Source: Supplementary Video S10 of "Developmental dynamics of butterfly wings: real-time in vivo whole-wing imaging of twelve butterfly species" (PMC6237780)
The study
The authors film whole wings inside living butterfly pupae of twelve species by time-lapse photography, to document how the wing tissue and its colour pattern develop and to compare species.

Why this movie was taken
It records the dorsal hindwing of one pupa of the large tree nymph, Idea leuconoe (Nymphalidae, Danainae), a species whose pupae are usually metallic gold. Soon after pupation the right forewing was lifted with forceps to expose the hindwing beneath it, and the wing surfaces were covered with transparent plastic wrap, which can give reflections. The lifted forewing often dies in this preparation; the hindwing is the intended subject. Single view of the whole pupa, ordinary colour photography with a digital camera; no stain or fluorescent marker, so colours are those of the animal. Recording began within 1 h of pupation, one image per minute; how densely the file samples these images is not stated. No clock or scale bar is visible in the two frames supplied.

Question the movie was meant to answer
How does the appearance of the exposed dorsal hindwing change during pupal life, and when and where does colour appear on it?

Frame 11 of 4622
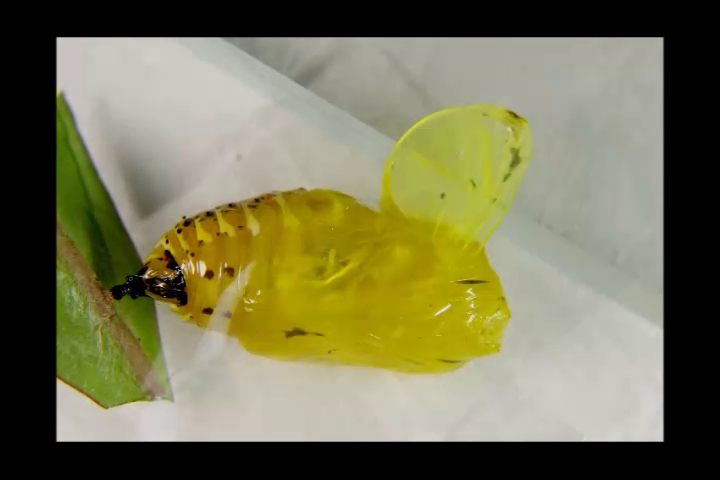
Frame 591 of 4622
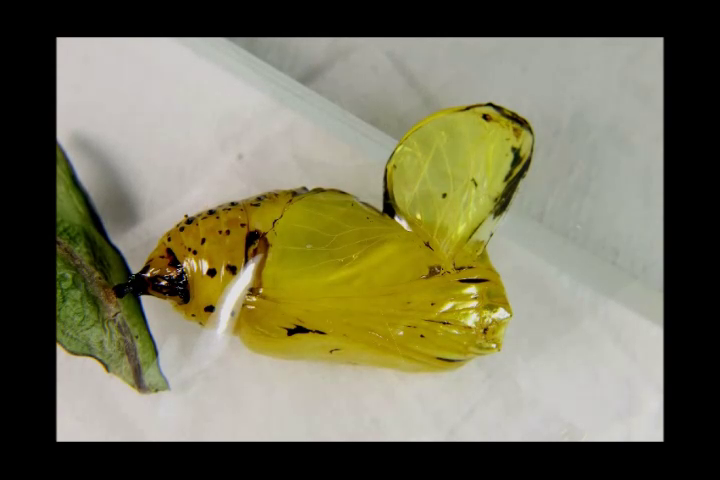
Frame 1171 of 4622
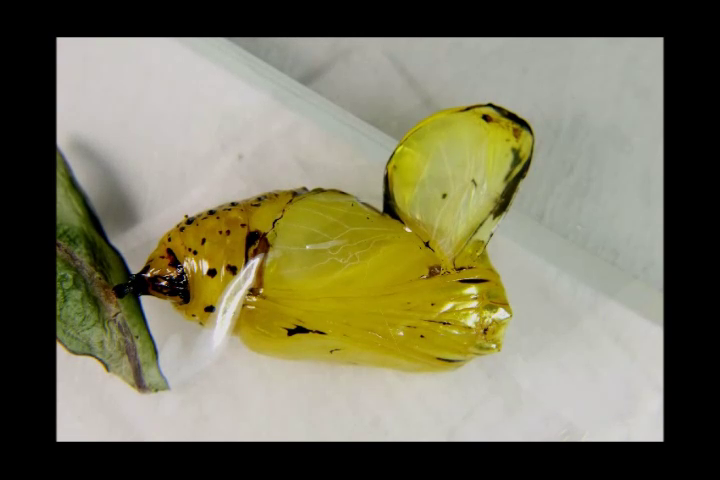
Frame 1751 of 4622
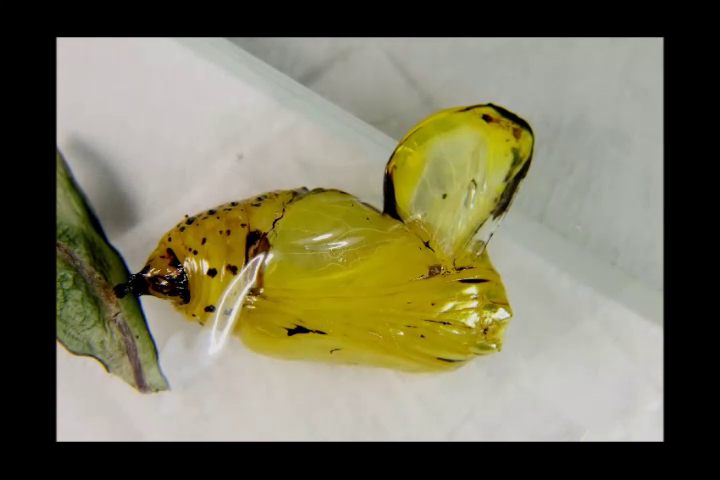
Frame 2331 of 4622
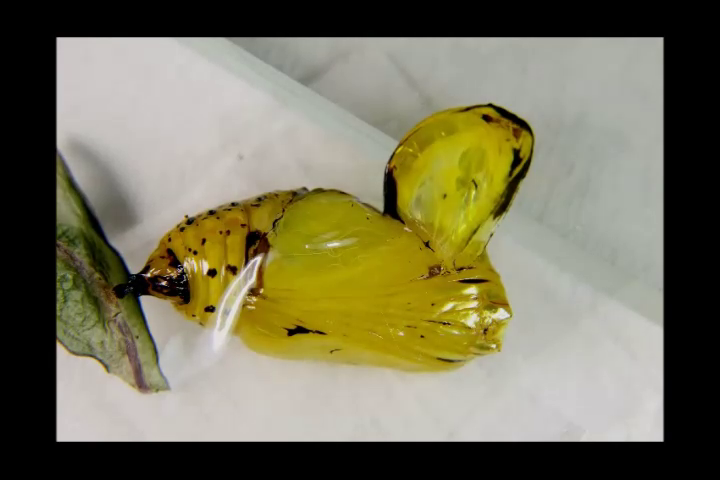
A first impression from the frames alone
A reversible milky state comes and goes in the hindwing long before the lasting cream phase, while the lifted forewing clears at its centre. Seen: the outer hindwing turns milky from about 850, is palest near 1321-1453 and is yellow again by 1849. During the same frames the lifted forewing develops a pale, sharply bounded centre inside a yellow rim, and the hindwing's winding branches tighten. Known: in a lycaenid the wing epithelia withdraw from the pupal margin and then expand again, slackening and stretching the tracheae. Inference: both wings may briefly empty of haemolymph or withdraw from their margins on one schedule. The hindwing would therefore pass through two opaque states with different causes, and only the later one would reflect scale maturation. A purely optical cause, or fluid shifts caused by the operation, remains possible.

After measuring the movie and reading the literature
Butterfly wings lose yellow for days, then recover
In one chrysalis of the large tree nymph, the outer hindwing and the centre of a lifted forewing lost their yellow colour for days and regained it, with yellow returning suddenly to the forewing, perhaps because yellow body fluid drained out and came back, though the operation and its plastic cover could be responsible.

In the one operated Idea pupa filmed, both exposed wings lose yellow and regain it, fully or in part. Relative to the untouched flank, the lower distal hindwing falls by about 10 units of yellowness between frames 850 and 1457 and recovers about half by 1849; the base hardly moves. Half of the lifted forewing blade turns pale while its rim yellows. The first reader's observation stands.

The interpretation fares less well. The wings do not keep one schedule. The lower hindwing starts before the forewing and the upper hindwing after it, and the hindwing begins to recover near 1610 while the forewing is still pale at 1905. At 1913 yellow runs back into the forewing, with a slight shift of the blade. I first read a matching hindwing jump as a shared refill. A direct test says otherwise: hindwing pixels outside the bright reflection change by 0.12 units on average, against 6.66 inside it. Those outside darken instead. The hindwing step is therefore a surface change, from the wrap or from a change in wing curvature, and these cannot be separated.

The slow paling is harder to dismiss as reflection. Mostly blue light increases, whereas a white veil should brighten red and green more than is seen, and the upper tracheae become crisper, not hazier. The later cream phase brightens all channels. This fits loss of a yellow filter, most simply haemolymph leaving the space between the wing sheets. The fluid, the spacing and the cause remain untested. Contrast in the forewing centre did fall, and the channel test is weak in the upper hindwing.

None of five other movies shows the reversal, and none contains a lasting abrupt return of colour in a wing. None repeats this operation in Idea, so absence cannot separate species from handling. In the literature opened, the nearest case is Zizeeria, in which the sheets shrink, tracheae loosen, and sheets re-expand. Junonia shows an appression front with reduced haemolymph space, and Drosophila wings appose, inflate and re-appose. What is left as new is a reversible loss of yellow in one butterfly pupa. The source paper does not report it, and its Fig. 7b omits the palest interval.

The decisive test is depth imaging of sheet spacing in several Idea pupae, lifted and unlifted, with and without wrap, at roughly 55 to 150 h. Fluid-poor wings that refill without wrap or lifting would make this development; absence would make it handling.

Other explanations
1. Wrap or surface optics (about 30% as main cause in the hindwing; near certain for its steps at 1913 and 2153). For: the hindwing jump sits in the reflection, with darkening elsewhere; wrap strip and junction streak change together; dots like bubbles at 1905. Against: blue-only colour change and sharp tracheae in the slow phase. Wrap movement could also cause the forewing refill by squeezing.
2. Normal peripheral adjustment and appression with no refill (about 10%). For: published whitening and tracheal loosening. Against: forewing yellow returns within about 16 frames.
3. Injury or death of the lifted forewing, fluid shifting and oxidising in a dying sac (about 10% for both wings; more for the forewing alone). For: the forewing browns from the rim and does not develop the pattern. Against as sole cause: hindwing pales too.
4. Lighting, camera movement or splice: rejected as main cause by flat background and flank b* and no body step. Video compression may smooth small changes but not a lasting 13-unit rise.

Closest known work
Nearest: PMC8320941 (passages opened), Zizeeria maha. Same: sheets shrink at about 59-67 h, re-expand and coalesce by 76 h; tracheae loosen and stretch. Differs: the passages describe no return of fluid colour. Left as new: only the reversible loss of yellow, in one Idea pupa.
PMC3931798 (passages opened), Junonia orithya: gray-white at 20-33 h, appression front with less haemolymph space, fore- and hindwing contract together every 10-20 min. Differs: no reversal described.
PMC10897427 (passages opened), Drosophila: sheets appose, inflate apart, appose again. Differs: fly, first day only.
PMC6237780 (source, opened): peripheral adjustment in all species examined.
PMC11856899, PMC13255644, PMC8776771, PMC3673169: listings only, not opened.

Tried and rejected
Shared sudden refill of both wings: rejected for the hindwing, since the jump is in the reflection. My earlier 10 and 14 SD hindwing values came from boxes overlapping it.
Shared schedule: not supported; the correlation over 850-1905 (0.64-0.95) is between slow trends.
Jump test, threshold 6 SD, in the other 5 movies: no wing jump in S1, S9, S11 or S18; S15 forewing has one at its last frame tested, 3731, a fall of 2.9; the S1 control alone has one at 1333. The same test finds the forewing jump in S10. It misses 2153, which is below 6 SD in every box.
S1 paling bumps: thorax rim and forewing tip rise too, so lighting or reflection. S15 mid-hindwing b* rises about 27 to 29 near 1450-1600, small and overlapping brightness steps; not counted. S18 shows no comparable reversal.
Trachea contrast in the lower distal box rises but includes reflection edges; not used.
Labels for S1 and S15 were swapped in a check printout; folder other12 is S1, other7 is S15.

